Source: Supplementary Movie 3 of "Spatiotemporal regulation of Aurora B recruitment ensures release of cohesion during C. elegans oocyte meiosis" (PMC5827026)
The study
The authors use C. elegans mutants, immunostaining and live imaging to test how the cohesin subunit REC-8, which helps hold sister chromatids together, and its regulators act during the two meiotic divisions of the oocyte.

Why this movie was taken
It shows a rec-8 deletion mutant (rec-8∆), for comparison with wild-type and other mutant embryos filmed in the same way. A single embryo, released from a dissected hermaphrodite, expresses histone H2B::mCherry, which marks chromatin (white on black; one panel, one channel). Filming is stated to cover the interval from metaphase I to the first mitotic division. Methods for these movies: Delta Vision microscope, 60x lens, stacks of 9–12 sections 1 µm apart, one stack every 5 s. No clock is printed, and how each stack was turned into a frame is not stated. Scale bar 20 µm.

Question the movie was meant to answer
In an embryo without REC-8, how does the chromatin behave over the filmed interval, and how are the chromosomes partitioned?

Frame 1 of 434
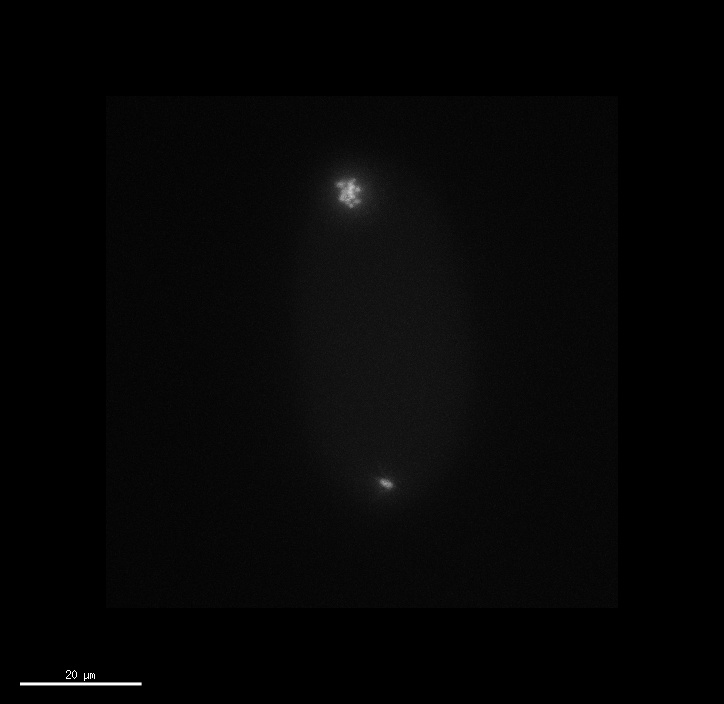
This is a newly fertilised C. elegans egg, filmed as it completes oocyte meiosis beside a waiting sperm nucleus. H2B::mCherry shows both genomes. The larger cluster near one end is the maternal chromosomes, and the compact body about 48 µm away, near the other end, is almost certainly the sperm chromatin, which stays condensed during the female divisions and normally marks the future posterior.

In wild type, six bivalents align on a small acentrosomal spindle at the cortex. Cohesin is cleaved in two steps: loss from the short arms parts homologs at anaphase I, and the REC-8 left between sisters holds them until anaphase II. Each division discards one set into a polar body, leaving a haploid maternal pronucleus. Without REC-8, earlier work found mostly univalents, whose sisters are held by COH-3/4 cohesin and tend to separate already at anaphase I. The movie tests what then remains for the second division.

Here the maternal chromosomes are condensed in one knobbly group, roughly 4–5 µm across, with no separated sets, which fits the stated metaphase I start. The many small lobes suggest more bodies than six compact bivalents, probably univalents, but they overlap too much to count. The spindle itself is unlabelled, so its orientation can't be read directly.

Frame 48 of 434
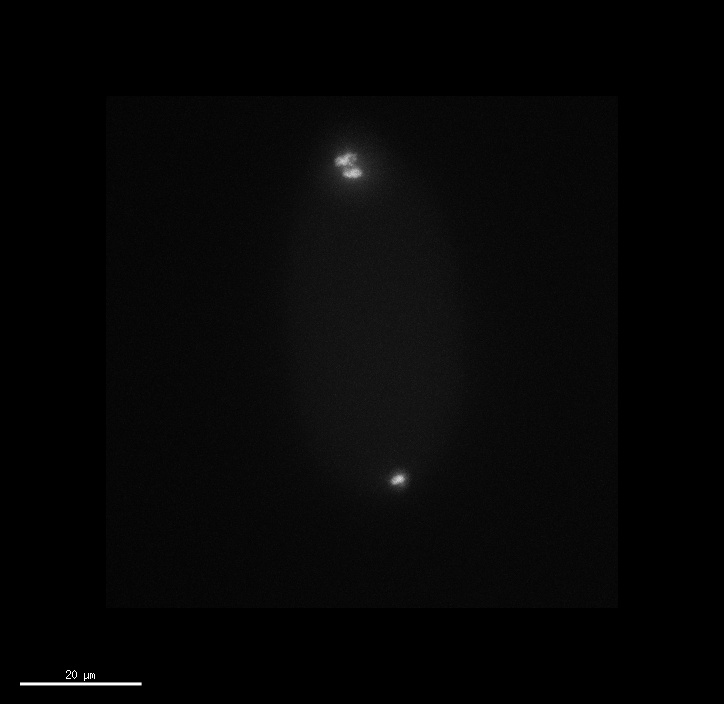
The oocyte has entered anaphase I without REC-8: within about 4 min, its single chromosome group has split into two compact sets, about 2.5 µm apart. They are similar in size, and one faces the nearby end of the egg, so that set is the likely polar-body candidate. Before splitting, the maternal group moved a few micrometres further from the sperm chromatin and rounded into a tight rosette of small bodies. This fits spindle shortening and rotation against the cortex, as known in wild type, though a changed viewing angle could also contribute. A gap appeared only by frame 40, then widened.

The separation implies that the remaining links were released, probably by separase cutting COH-3/4 cohesin. In other work, microtubules between the sets help push them apart. Similar set sizes suit sister separation of univalents, but H2B can't distinguish sisters from homologs. The sperm chromatin stays compact, as expected before meiotic exit.

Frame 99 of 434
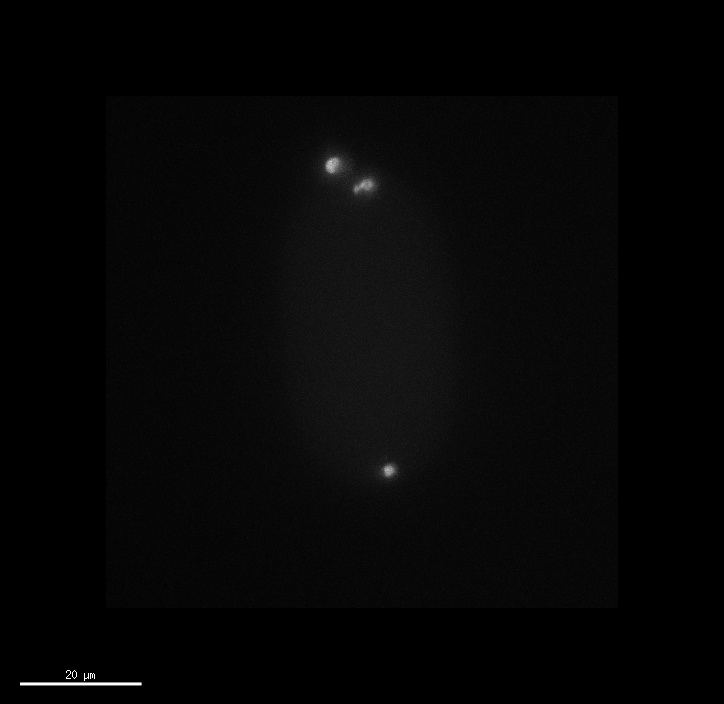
The embryo has completed the separation of anaphase I and is probably sealing one set into the first polar body. Over about 4 min the two maternal sets moved from roughly 2.5 to 6 µm apart, with no chromatin bridge or lagging chromosome visible between them. Their slow parting as flat plates fits spindle elongation, with central-spindle microtubules pushing the sets apart as in wild type. So loss of REC-8 doesn't prevent an orderly first division here.

By the latest frame the fates of the sets seem to diverge. The outer set, at the edge of the egg's faint H2B haze, has rounded into a compact ball, as polar-body chromatin does. The retained set is becoming irregular, with a small lobe protruding, perhaps as a second spindle assembles around it. Neither membrane nor spindle is labelled, so extrusion and meiosis II entry are inferred. If sisters have already parted, the retained chromatids now lack partners to pair against at metaphase II. The sperm chromatin remains condensed.

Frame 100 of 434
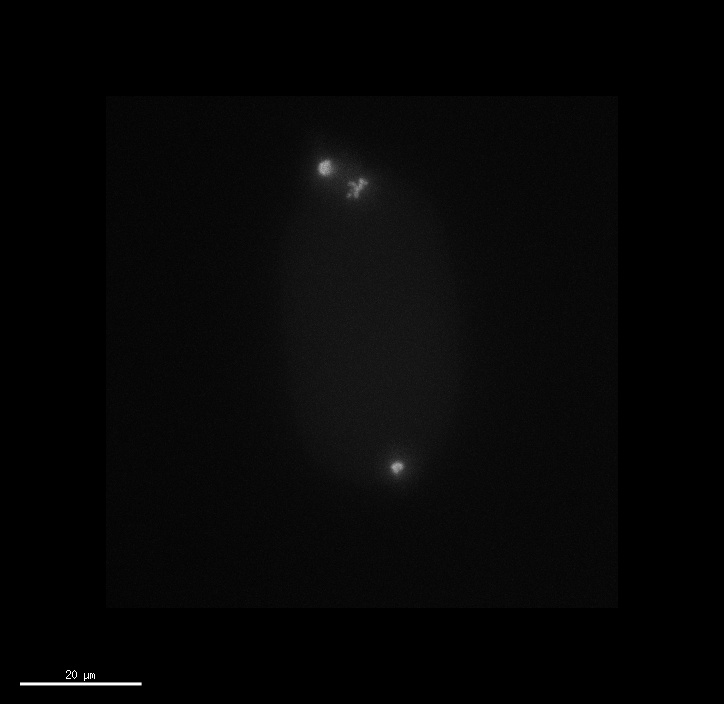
The retained maternal chromatin now appears loosened into a branched, open cluster of small bodies about 3.5–4 µm across, as expected when chromosomes individualise while a second meiotic spindle forms around them. This supports the earlier inference of meiosis II entry. At least five or six lobes, each about 1 µm, can be made out, but overlap prevents a reliable count. They probably include single chromatids whose sisters left at anaphase I; without partners, these could not make the paired, opposing attachments of a normal metaphase II.

The speed needs caution. So large a rearrangement is unlikely within 5 s, and the maternal sets and sperm chromatin shifted in opposite directions, as if the whole egg had turned slightly. A recording break is likely, with sharper focus also revealing lobes previously blurred together. The outer set remains a compact ball, still about 6 µm away, consistent with polar-body chromatin left out of the second division. The sperm chromatin is still condensed.

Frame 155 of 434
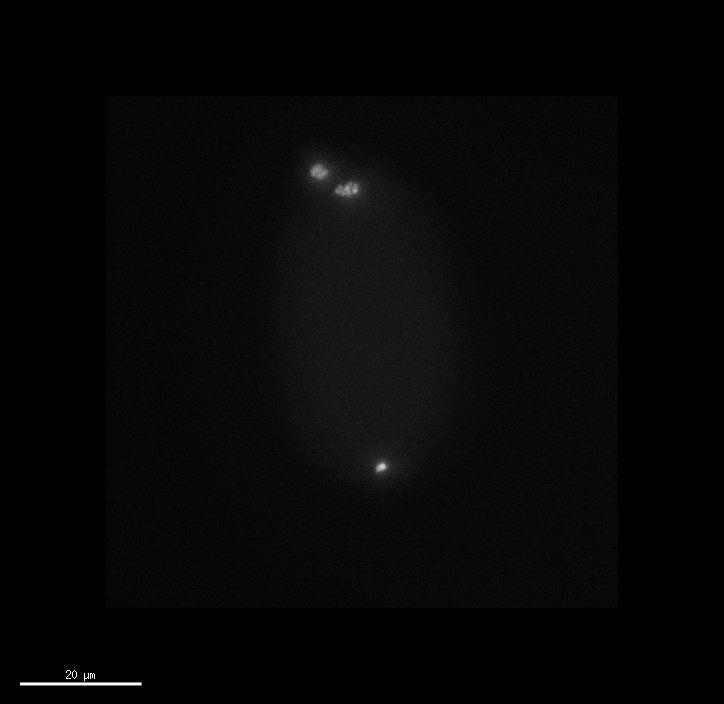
The embryo is holding its retained chromosomes undivided in meiosis II for about 4.5 min. The retained set first opens into a loose ring of roughly eight or nine resolvable bodies. It then shuffles and gathers into a tighter, elongated group, about 4 by 2.5 µm, still without two separated sets. Microtubules are probably drawing the chromosomes in, although a changed viewing angle could also flatten the group.

More than six bodies suits up to 12 chromatids whose sisters parted at anaphase I, but H2B can't show whether any are still paired. In other rec-8 embryos with labelled tubulin, about 12 separated chromatids enter metaphase II surrounded by a shapeless cloud of microtubules with no two poles (PMC9632809), so a proper metaphase plate isn't expected. That would explain loose gathering without bipolar alignment here, but this spindle is unlabelled.

The polar-body candidate remains a separate, lumpier ball. Its distance from the retained set swings between about 4 and 8 µm, widest near frame 124, without a lasting trend, probably as the two bodies shift or rotate. The sperm chromatin stays compact, so pronucleus formation hasn't begun.

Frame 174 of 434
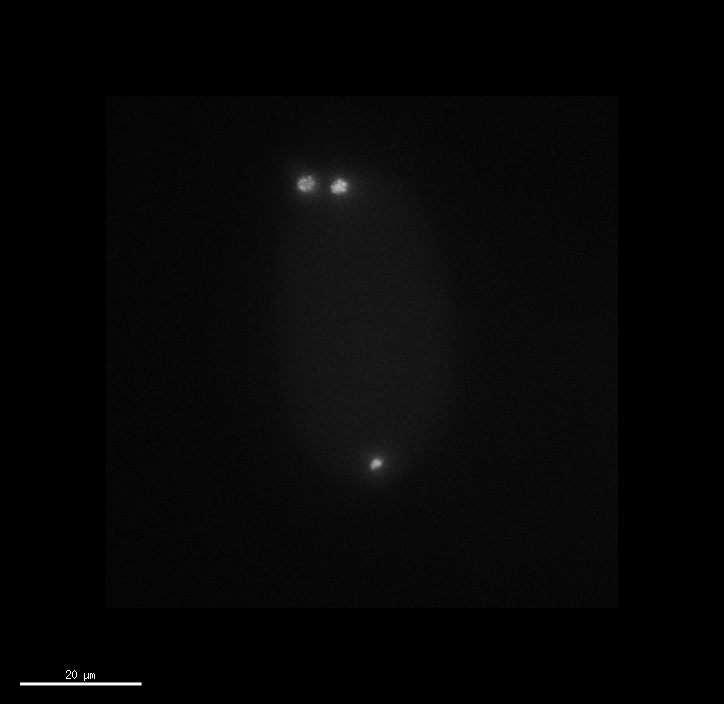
The oocyte is still holding its retained chromosomes in meiosis II, but has drawn them into a tighter group without dividing them. Over about 95 s, the elongated group of roughly 4 by 2.5 µm shortens to a rounded, brighter cluster about 3 µm across. Most of this happens within the first 50 s, and the cluster then keeps its form. It still looks lobed, with no gap or second set.

In other rec-8 embryos, the apolar microtubule mass around the separated chromatids shrinks about when a wild-type spindle would shorten, a step driven by APC-dependent loss of CDK1 activity, yet the chromatids don't part (PMC9632809). This gathering may report the same step: the cell-cycle clock advances although no bipolar spindle is ready to pull the chromatids apart. However, the polar-body candidate swings about 3 µm relative to the egg, ending up beside the retained set, while their spacing stays between about 5 and 6 µm. Local rotation could therefore present an elongated group end-on and mimic compaction.

The sperm chromatin remains condensed, so there is no sign of meiotic exit yet.

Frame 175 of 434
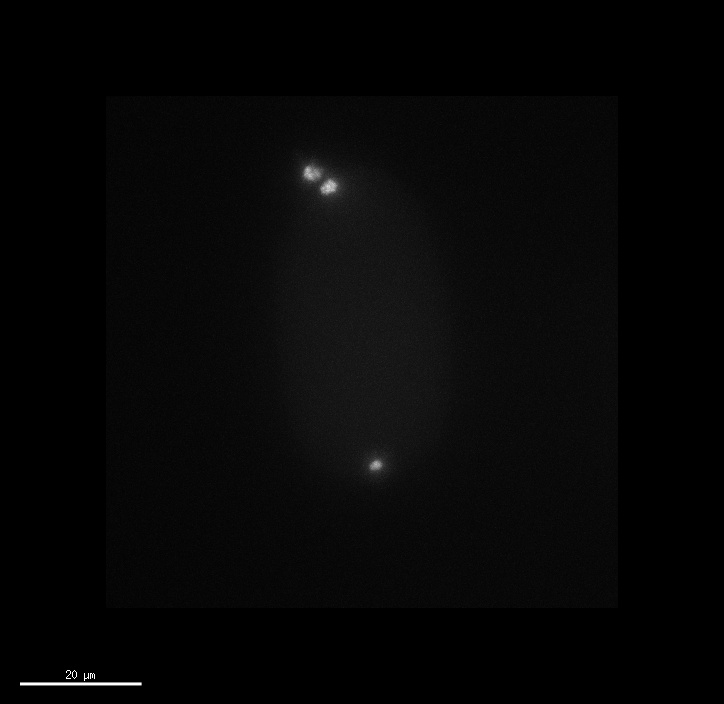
The embryo is still in meiosis II with its retained chromosomes undivided. They remain one bright, lobed cluster about 3 µm across, with no gap and no second set. What changes is their spacing from the polar-body candidate, which drops abruptly from about 5.5 to 3.7 µm as that body moves toward the egg's end and the retained cluster moves toward it.

This probably isn't chromosome segregation. Spindle-driven movements earlier took minutes, whereas this shift of roughly 2 µm for each body appears in a nominal 5 s. The sperm chromatin moved only about 0.3 µm. The egg may have rolled about its long axis, foreshortening the distance, but the polar-body candidate's movement toward the end suggests it also shifted locally. As at frame 100, a recording break is likely.

The retained cluster looks similarly compact in this new arrangement, which modestly favours real gathering over an end-on view. The sperm chromatin remains condensed, so there is still no sign of meiotic exit.

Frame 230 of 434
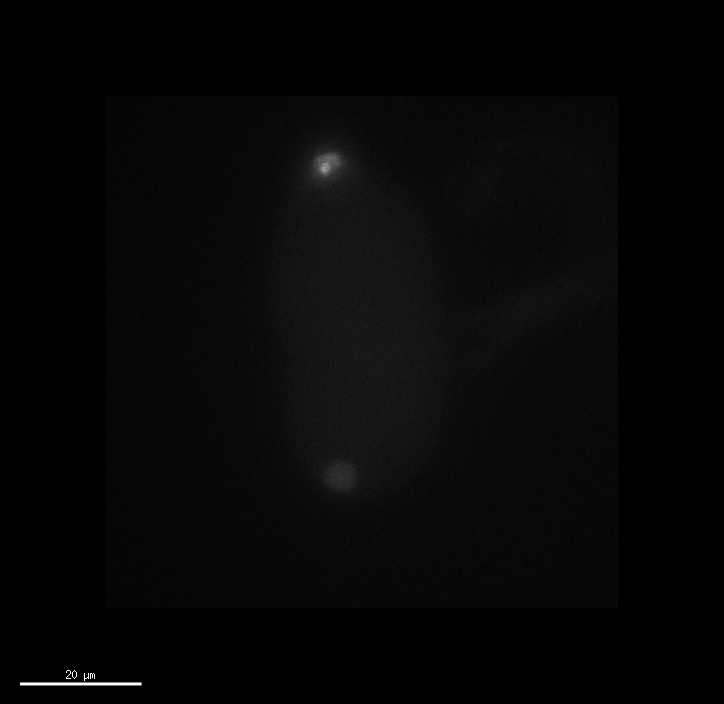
The embryo is leaving meiosis, and both genomes begin to decondense without the retained chromosomes having divided. Over about 4.6 min the sperm chromatin swells from a compact body about 2 µm across into a dim, even sphere about 5 µm across, a young paternal pronucleus. Its expansion starts near frame 184 and is clear by frame 193. As CDK activity falls, chromatin normally decondenses and a nuclear envelope forms and imports protein; dilution of H2B over a larger volume would explain the dimming.

The retained maternal set follows. From about frame 200 it loosens from a lobed cluster of about 3 µm, dims and stretches past 4 µm, becoming smooth, while the polar-body chromatin stays bright and compact. That contrast keeps the two identifiable even as they close to about 2 µm, part to about 4 µm, pass over each other near frames 209-213 and re-emerge in reversed places. Polar-body chromatin dims abruptly at frame 220, probably by leaving focus, then shows as a bright spot on the diffuse maternal chromatin.

No gap opens in the retained set and no third body appears, although the brief overlaps could hide a small fragment. Meiotic exit therefore proceeds without a second partition. In other rec-8 embryos the separated chromatids likewise fail to form two masses at meiosis II (PMC9632809), which would leave the extra chromatids in the maternal pronucleus.

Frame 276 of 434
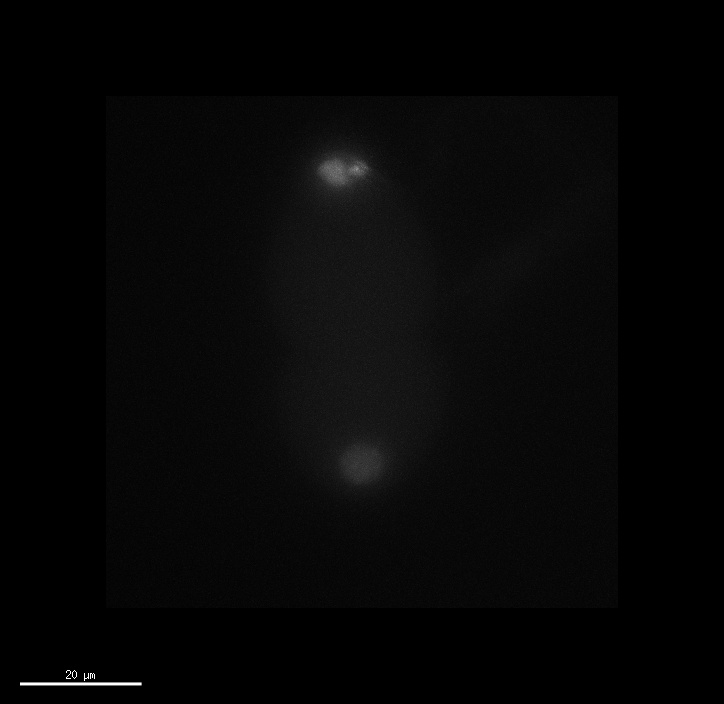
The embryo has finished meiosis and is building its two pronuclei, with no sign that the retained chromosomes ever divided a second time. The maternal end now resolves into just two bodies: a small, compact one about 3 µm across at the egg's edge, almost certainly the first polar body, and a broader, smoother one that grows to about 5 µm, the maternal pronucleus. Their spacing rises to about 5 µm and falls again, more like shifting or rotation than segregation.

No second polar body appears, so both chromatid sets probably share this pronucleus, making it diploid rather than haploid. H2B brightness can't confirm that, and a hidden polar body remains possible.

The zygote also begins pseudocleavage. From about frame 242 its H2B-filled cytoplasm pinches near mid-length, and by frame 276 the waist is about 24 µm against 27-28 µm on either side. In wild type this transient furrow comes from anterior-directed contraction of the cortical actomyosin as the sperm centrosome sets polarity, so the polarity programme appears to run without a second meiotic division; the cortex is unlabelled here.

The paternal pronucleus swells from about 5 to 7 µm, as expected from nuclear import, and shifts about 2 µm inward. The pronuclei remain far apart, so migration is barely under way.

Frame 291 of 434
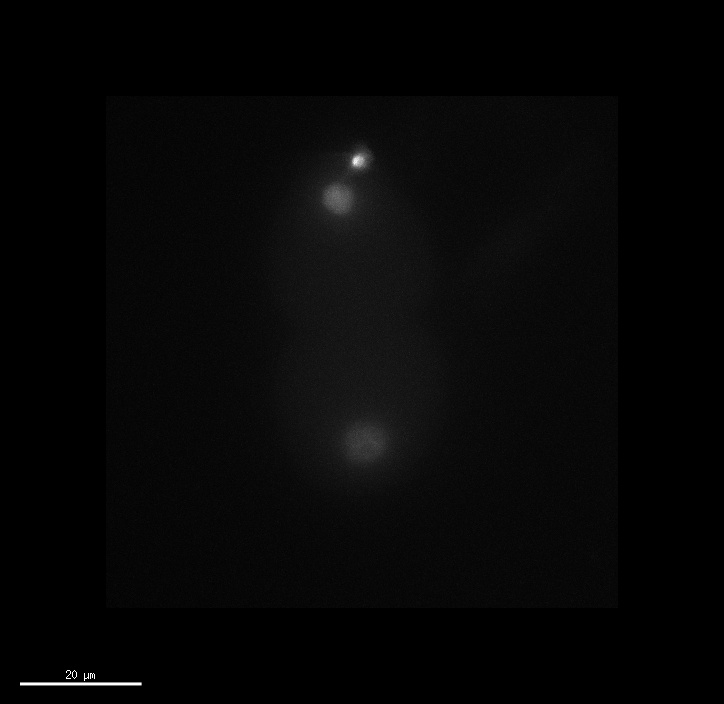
The two pronuclei have begun travelling toward each other, closing from about 48 to 40 µm in a nominal 75 s. The maternal pronucleus rounds up, stays about 5 µm across and moves some 4.5 µm away from the egg's end, while the slightly larger paternal pronucleus advances about 3.5 µm. In wild type, cytoplasmic flow and then dynein on sperm-aster microtubules draw in the maternal pronucleus; neither is labelled here. The pseudocleavage waist is at its deepest, nearly 4 µm narrower than the egg on either side by about frame 285, so cortical contraction, and probably the flow it drives, peaks as migration starts.

The retained chromatin leaves as one smooth nucleus, and the polar-body chromatin stays behind, strengthening the case that meiosis II produced no separate set. The abrupt change from a dim, hooked body to a bright compact one between frames 287 and 289 is probably refocusing or a recording break, so part of the 7 µm separation may be apparent. Its dimmer edge could still hide another fragment, so a second polar body isn't fully excluded.

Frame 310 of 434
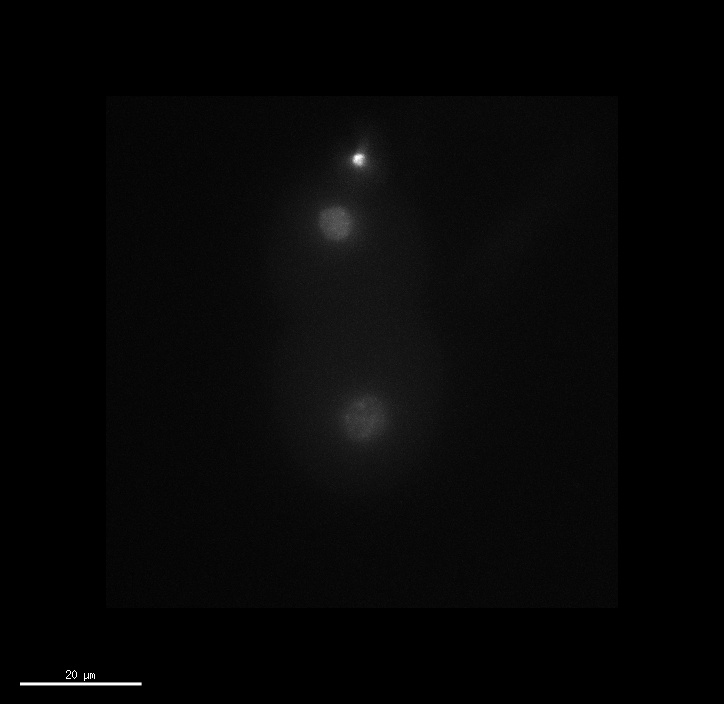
The two pronuclei keep converging at a steady pace, closing from about 40 to 33 µm in a nominal 95 s. Each advances roughly 4 µm, about 2.5 µm/min, while the polar-body chromatin barely moves, so this is transport inside the egg rather than the egg shifting. In wild type, the maternal pronucleus usually travels farther and faster once sperm-aster microtubules capture it; the nearly equal shares here suggest that this fast phase hasn't started.

Both pronuclei grow only slightly, but H2B becomes mottled, clearly in the paternal one and more weakly in the maternal. This probably marks early chromosome condensation for the first mitosis, though focus could contribute.

The maternal pronucleus is smaller and brighter. That could mean extra chromatids in less volume, but size also depends on nuclear import, so it doesn't establish ploidy. The polar-body chromatin's dim edge has faded, and no second body has emerged as the pronucleus moves away, further supporting a failed second extrusion.

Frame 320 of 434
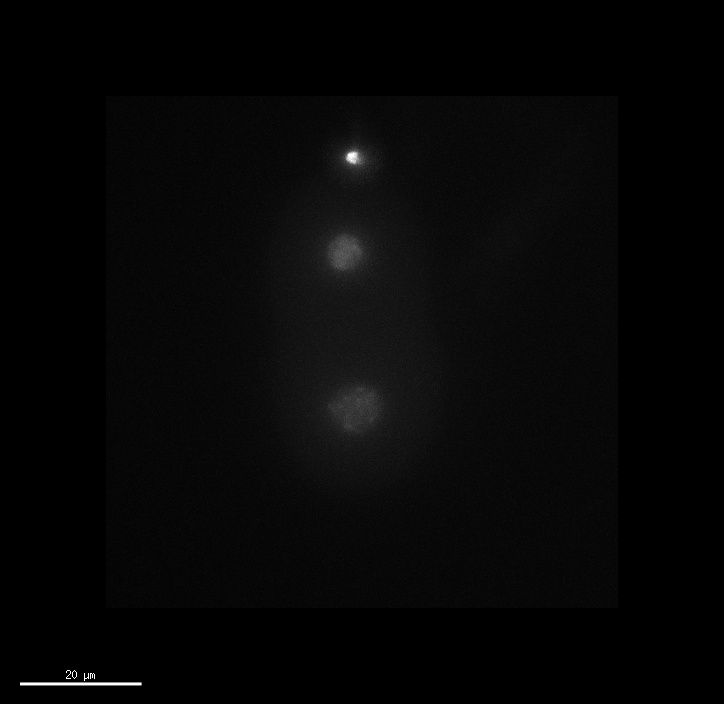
The maternal pronucleus now appears to be entering its fast migration phase. In a nominal 50 s it travels about 5 µm toward the sperm-derived pronucleus, most of it in the second half, reaching roughly 8 µm/min against about 2.5 µm/min before. The paternal pronucleus advances only about 2 µm, near its earlier pace, and the gap closes from about 33 to 26 µm. This asymmetry fits known wild-type behaviour, in which dynein on the maternal nuclear envelope pulls it along sperm-aster microtubules toward the centrosomes; the asters are unlabelled, so that cause is inferred.

The pseudocleavage waist relaxes over the same interval, from about 2.5 µm deep to almost nothing by frame 318. The fast phase therefore begins as cortical contraction subsides, which fits a handover from flow to aster-based pulling.

H2B is now more clearly patchy in both pronuclei, supporting synchronous chromosome condensation in prophase. The paternal pronucleus still swells slightly, to about 8 µm.

The polar-body chromatin stays behind as one compact body, shifting only about 1 µm. The maternal pronucleus travels as one nucleus with no visible fragments, so its retained chromatin, whatever its ploidy, appears transport-competent and able to condense.

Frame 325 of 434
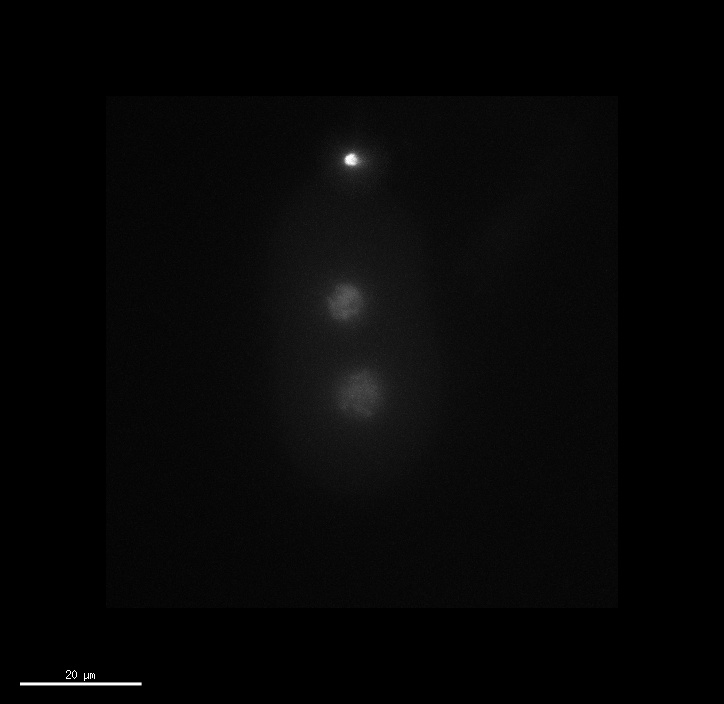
The maternal pronucleus is now fully in fast migration. In a nominal 25 s it covers about 8 µm, against about 2.5 µm for the paternal pronucleus, and their centres close from about 26 to 15 µm. Its pace is roughly 15 µm/min for the first 20 s. The last step of about 3 µm in 5 s is so much longer that it may include a dropped time point, though a real acceleration is possible. Speeding up on approach fits dynein engaging more sperm-aster microtubules nearer the centrosomes; the asters remain unlabelled. The paternal pronucleus itself moves inward, so the two should meet in the posterior half, as is usual in wild type.

H2B in the maternal pronucleus becomes more clumped, consistent with continuing prophase condensation, while the softer paternal outline probably reflects focus. The polar-body chromatin barely moves and no fragments trail behind, so the maternal nucleus copes with pulling even though REC-8 is absent.

